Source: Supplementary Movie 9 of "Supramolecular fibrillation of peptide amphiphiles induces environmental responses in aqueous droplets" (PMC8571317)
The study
No cells are filmed. The authors enclose a peptide precursor (PC8) in water droplets in dodecane oil, stabilised by the surfactant Span 80. Octanal (T8) added to the oil reacts with PC8 to make a negatively charged peptide amphiphile designed to assemble into fibres. They ask how this affects the droplets and their surroundings.

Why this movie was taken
It is one of a series run with fluorescent dyes of different charge; here the dye is anionic TAMRA (red). Thioflavin T (green) reports peptide β-sheet assemblies and is used to see fibres. The paper calls the dyes external, although its methods list them at 10 µM in the water phase. Epifluorescence, single two-colour panel; by the stated playback (x150, 5 frames per second) frames are 30 s apart, about 25 min in all. When octanal was added relative to the first frame is not stated. Scale bar 100 µm.

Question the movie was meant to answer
With an anionic dye present, what happens over time to the Thioflavin T signal, to the dye's distribution and to the size, number and contacts of the droplets?

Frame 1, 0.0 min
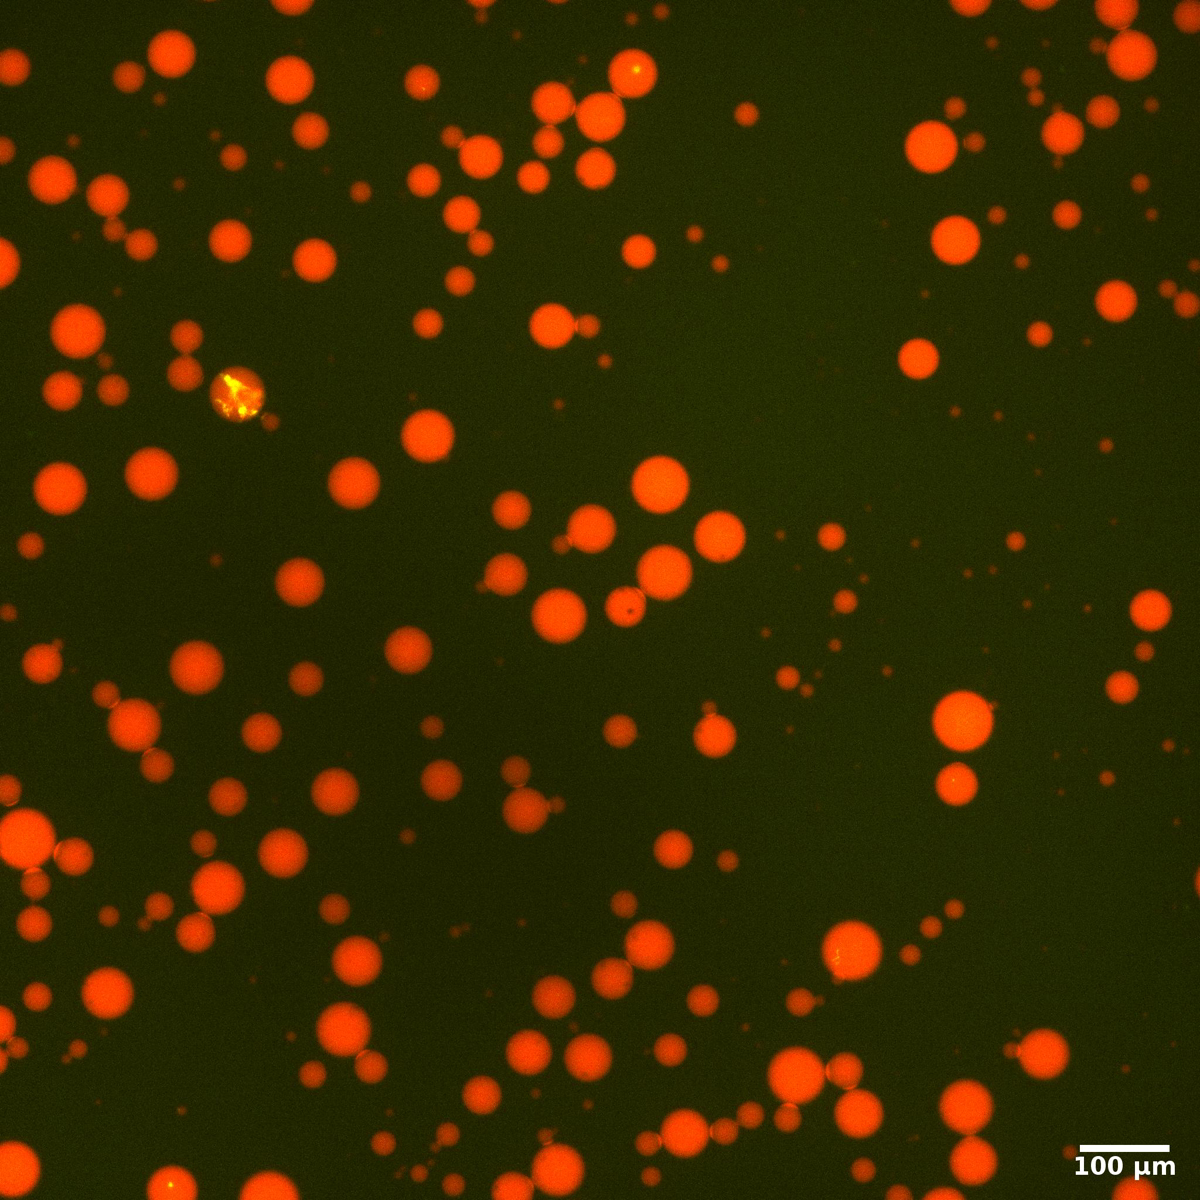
This is a cell-free system: water droplets in dodecane, each walled off by a surfactant layer of Span 80. The droplets hold the precursor PC8, and octanal has to arrive from the oil. Coupling the two, probably at or near the interface, gives the precursor a hydrophobic tail. The resulting anionic amphiphile is designed to stack into β-sheet fibres, which Thioflavin T (ThT) reports by brightening when it binds. TAMRA is also anionic, so the experiment probes whether like charge keeps it away from the fibres, and whether assembly alters dye exchange and droplet stability.

At this point nearly all droplets look unassembled. TAMRA fills them while the oil carries little of it, so the dye is already in the water phase. In the larger droplets its signal is at the recording's ceiling, so small differences inside them cannot be read. Smaller droplets look dimmer, probably because epifluorescence sums a shorter depth of dye. Diameters run from a few micrometres to about 65 µm, and most droplets stand apart, with some touching in pairs or short chains without merging.

One droplet already contains bright, branched ThT-positive clumps, and a few others hold small specks. Assembly may therefore have begun unevenly, perhaps by rare nucleation, though pre-existing aggregates are possible since the time of octanal addition is unknown.

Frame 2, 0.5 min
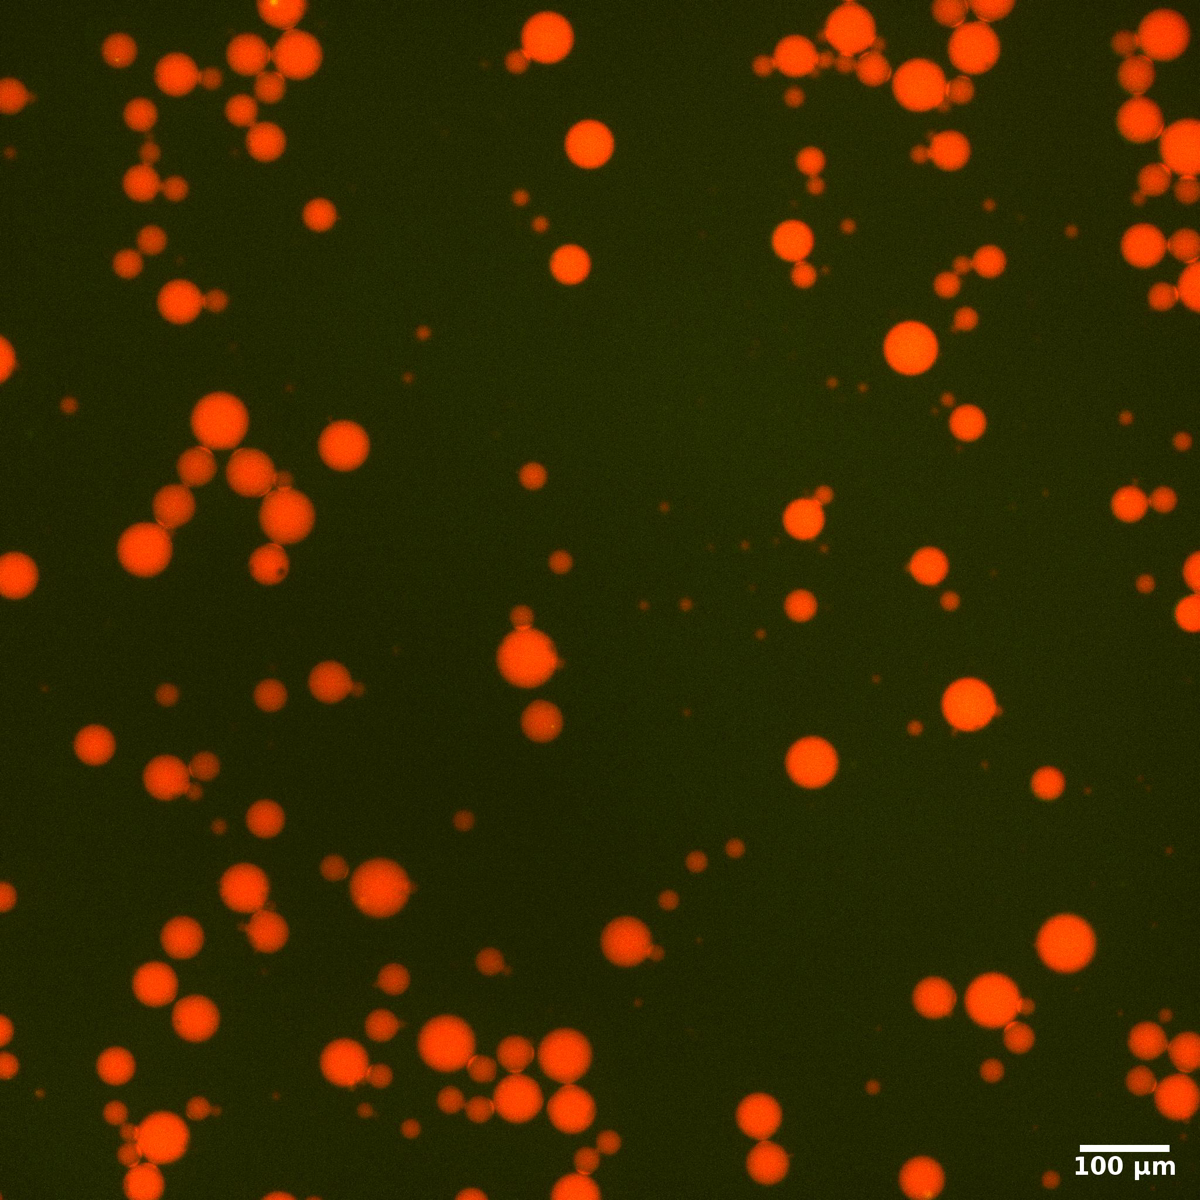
The droplet population is being swept sideways by a flow in the oil, and the resulting collisions increase contacts without visible fusion. Recognisable large droplets travelled about 400-490 µm, but some small ones only about 270 µm, so this is not simply a shift of the whole sample. Water is denser than dodecane, so the droplets probably rest near the floor, where large ones reach into faster oil and overtake small ones.

The group containing the droplet with a dark inclusion shows the result: members that were mostly separate now form touching chains. They stay round and distinct, so the Span 80 layers still resist coalescence. Convection or residual loading flow is a likely driver; surface-tension gradients from octanal are possible but untested here.

The ThT-rich droplet was probably carried out of view, so its disappearance does not indicate fibre disassembly. At least three droplets that held ThT-positive specks at the start can be recognised after the move and still hold specks, so these aggregates belong to their droplets and have not spread to neighbours. TAMRA shows no visible release into the oil.

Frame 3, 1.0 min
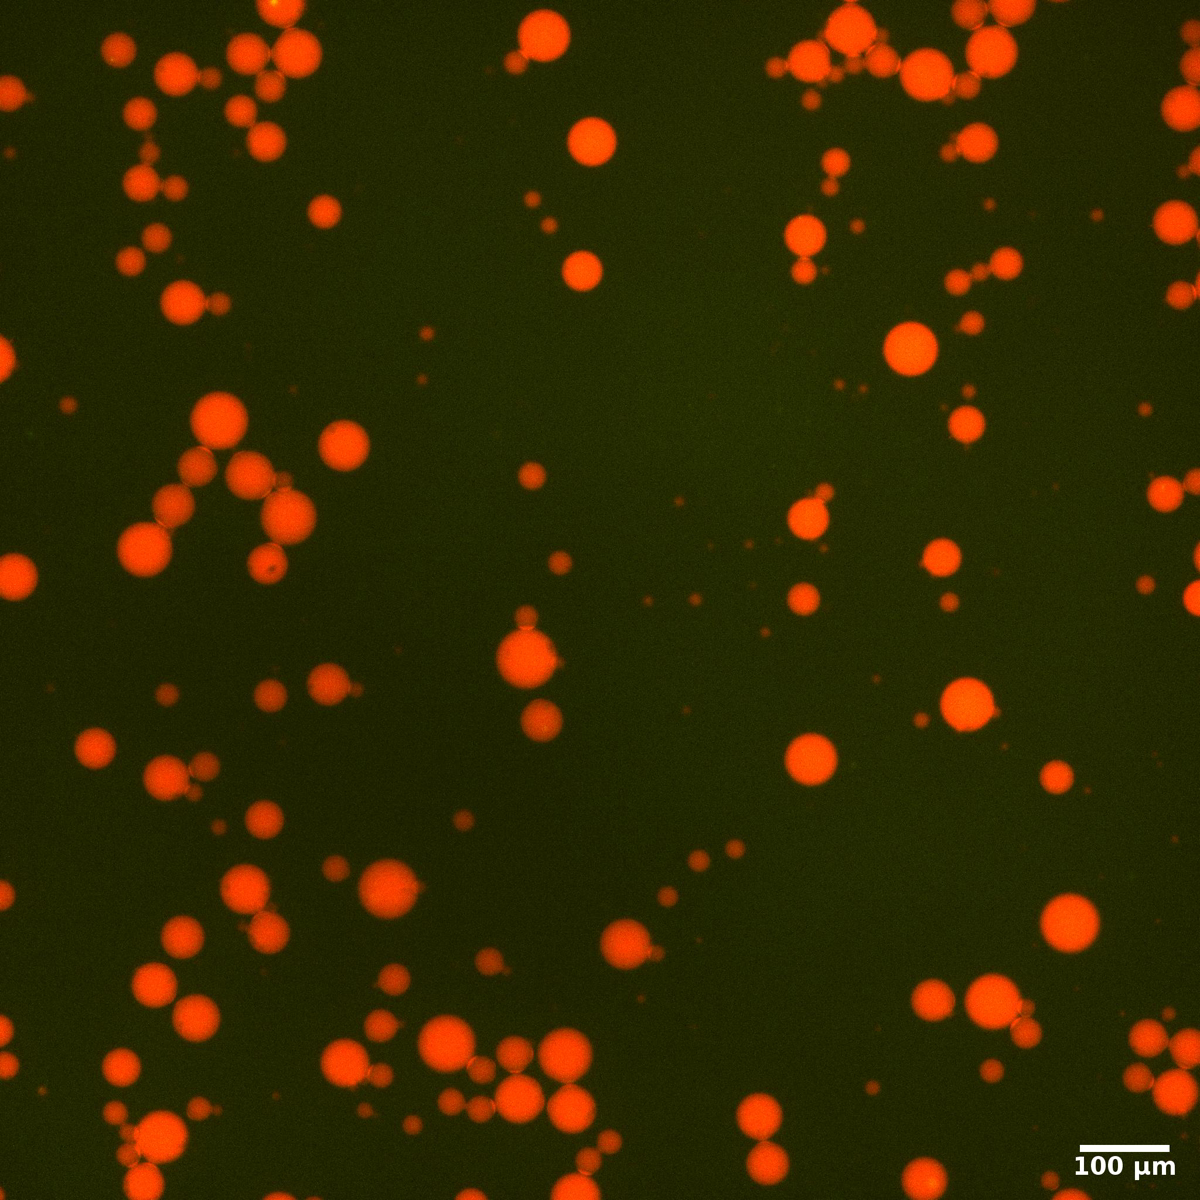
The flow has mostly died away, leaving a weakly drifting population. Many droplets on one side barely move, while groups near the opposite edge travel about 40-50 µm in 30 s, roughly a tenth of the fastest earlier displacement. This fading favours residual flow from loading or handling, though local convection could continue.

Several large droplets stay put while smaller neighbours drift past, so my earlier suggestion that large ones ride faster oil is not a general rule; some may now be held by friction or adhesion at the floor. In the upper moving cluster, droplets tighten their contacts and small partners swing around larger ones, yet all remain distinct, with no clear fusion or size change.

The dark inclusion shifts about 10 µm inside its still-positioned droplet, implying internal circulation or droplet rotation. Its low TAMRA signal fits trapped oil or a dye-excluding aggregate. ThT shows only isolated specks, with no new visible fibre network, and TAMRA remains in the water.

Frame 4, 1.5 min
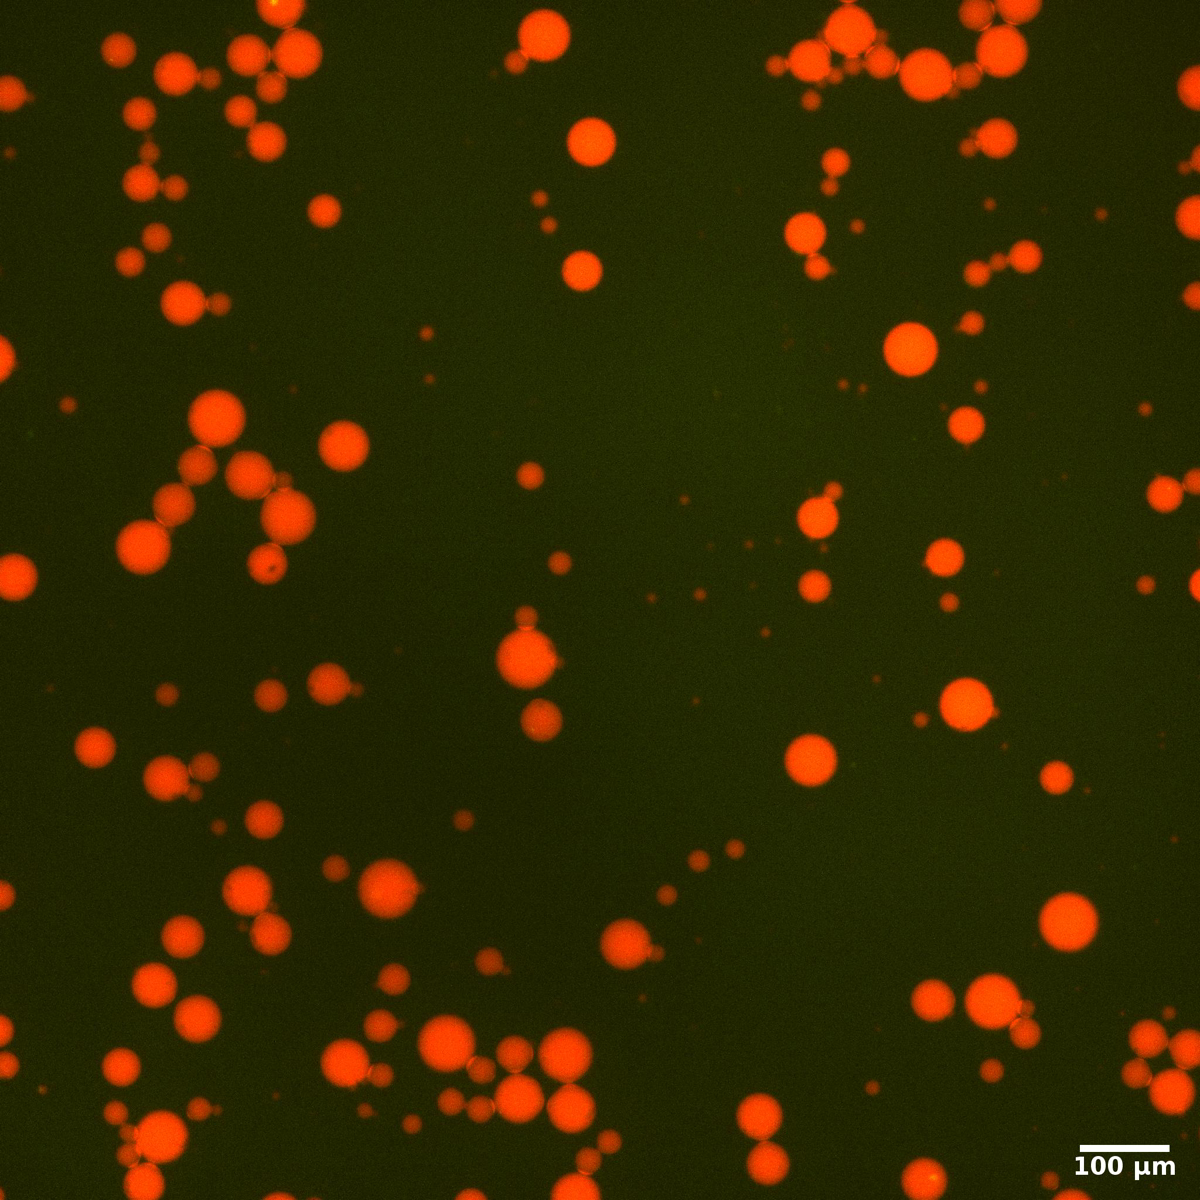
The oil flow keeps dying down, and most of the population is now at rest. The fastest droplets, near the edge that was still drifting, move only about 25-28 µm in 30 s, roughly half the previous step. This continued decay again points to residual flow rather than a sustained reaction-driven current.

Motion is patchy: a three-droplet chain advances together by about 22-25 µm while a large droplet just below it stays fixed. The chain keeps its spacing, so its members probably adhere weakly. Elsewhere a small droplet swings about 15 µm around its larger, nearly stationary partner without merging, suggesting that such contacts are mobile and that Span 80 still prevents coalescence.

The dark inclusion now holds its place within its droplet, consistent with its earlier shift having been flow-driven. Sizes are unchanged, TAMRA stays in the water, and ThT marks only isolated specks. Any PC8–octanal coupling under way has not yet produced a visible fibre network or detectable dye release.

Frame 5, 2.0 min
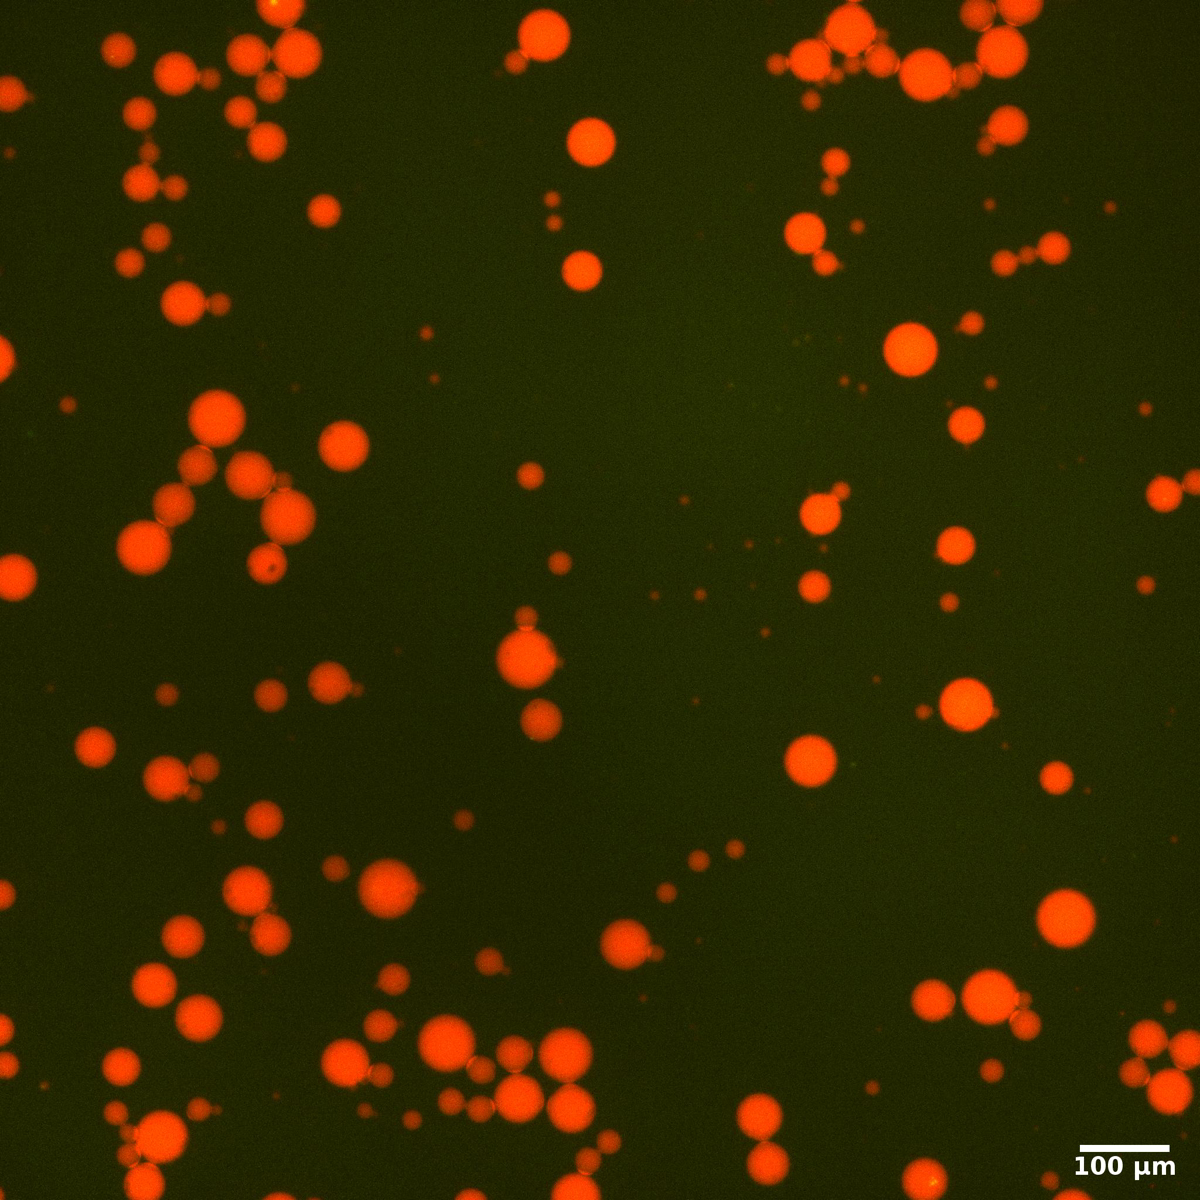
The oil is still carrying some droplets in local streams, while most of the population rests. The three-droplet chain seen earlier advances about 30-35 µm as a unit, faster than its 22-25 µm in the previous step, so the decay I described was not steady everywhere. Weak convection may be outlasting any loading flow, or droplets may be intermittently released from the floor. The large droplet below the chain stays fixed, so neighbours differ in how firmly they are held or in the flow they feel.

The chain straightens slightly without separating, again suggesting weak, mobile adhesion. One mid-sized droplet moves about 17 µm away from its stationary small neighbour, so closeness alone does not bind droplets together.

No fusion or size change is evident. TAMRA remains in the water, and ThT shows only a few points in droplets plus very faint specks between them, too weak to count as new fibre growth.

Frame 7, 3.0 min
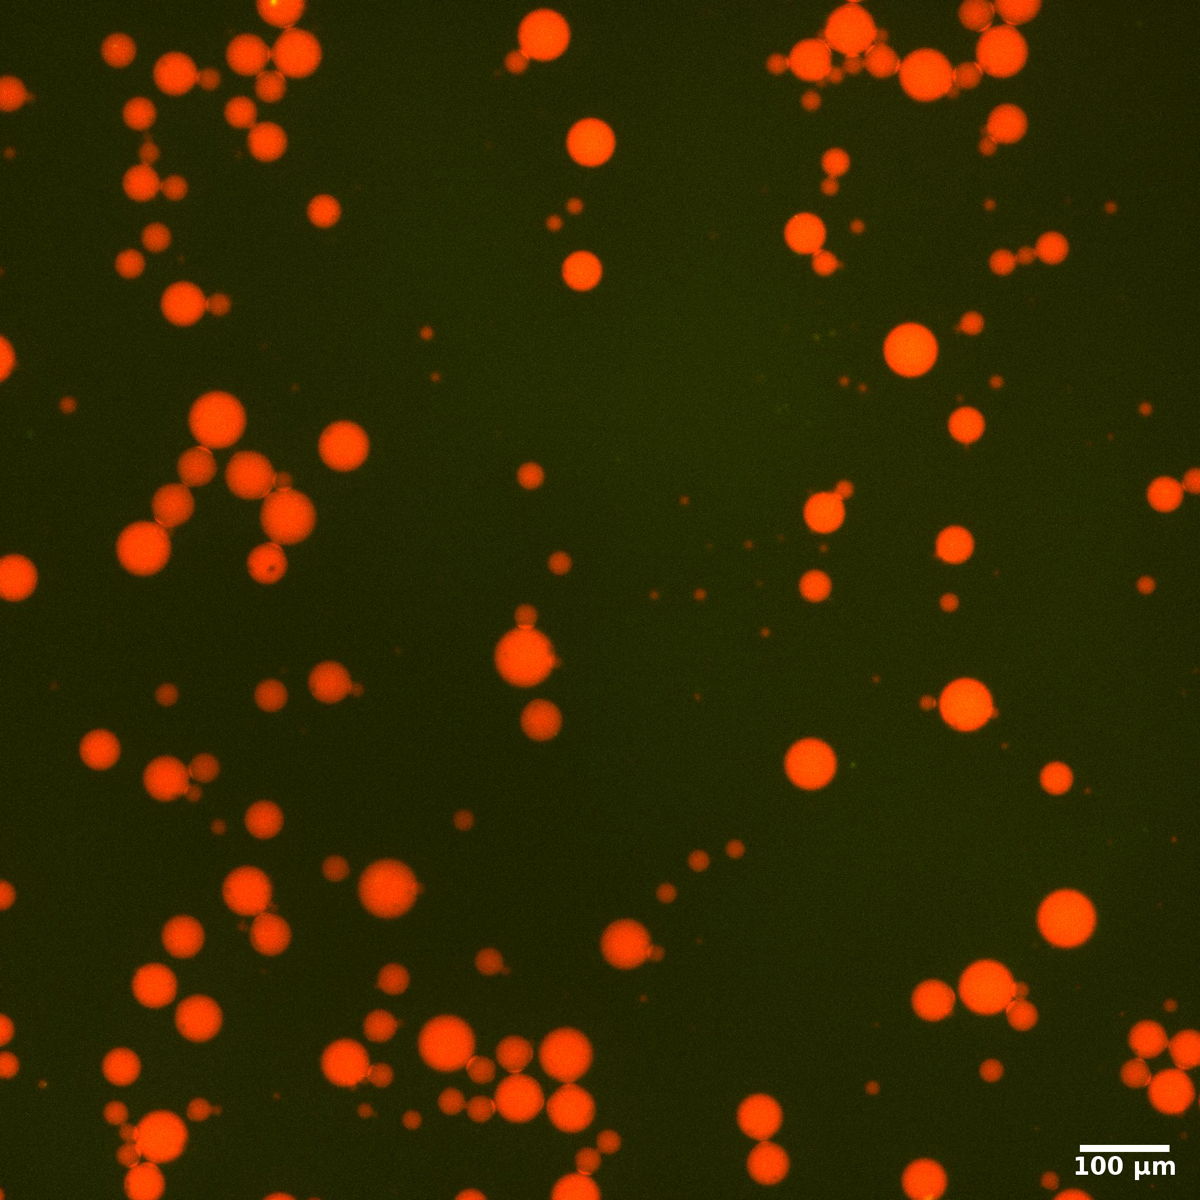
The droplets have largely settled, and the remaining motion is local rather than a shared stream. Most shift by no more than a few micrometres over the minute, and a touching three-droplet chain, apparently the one followed earlier, has almost stopped.

A few groups still rearrange. A large droplet and its two small satellites move about 11 µm together while the adjacent droplet stays put, so the satellites probably adhere to it. One small droplet swings about 25 µm around a stationary partner of similar size, and another moves in almost against a large droplet. Neither merges, so the Span 80 layers still resist fusion, and no diameter visibly changes.

A ThT-positive speck near the lower rim of one droplet shifts outward and is lost from view; rotation or internal flow out of the field or focus is likelier than disassembly. No ThT-positive network appears, and TAMRA remains in the water, so any coupling of PC8 with octanal has no visible consequence yet.

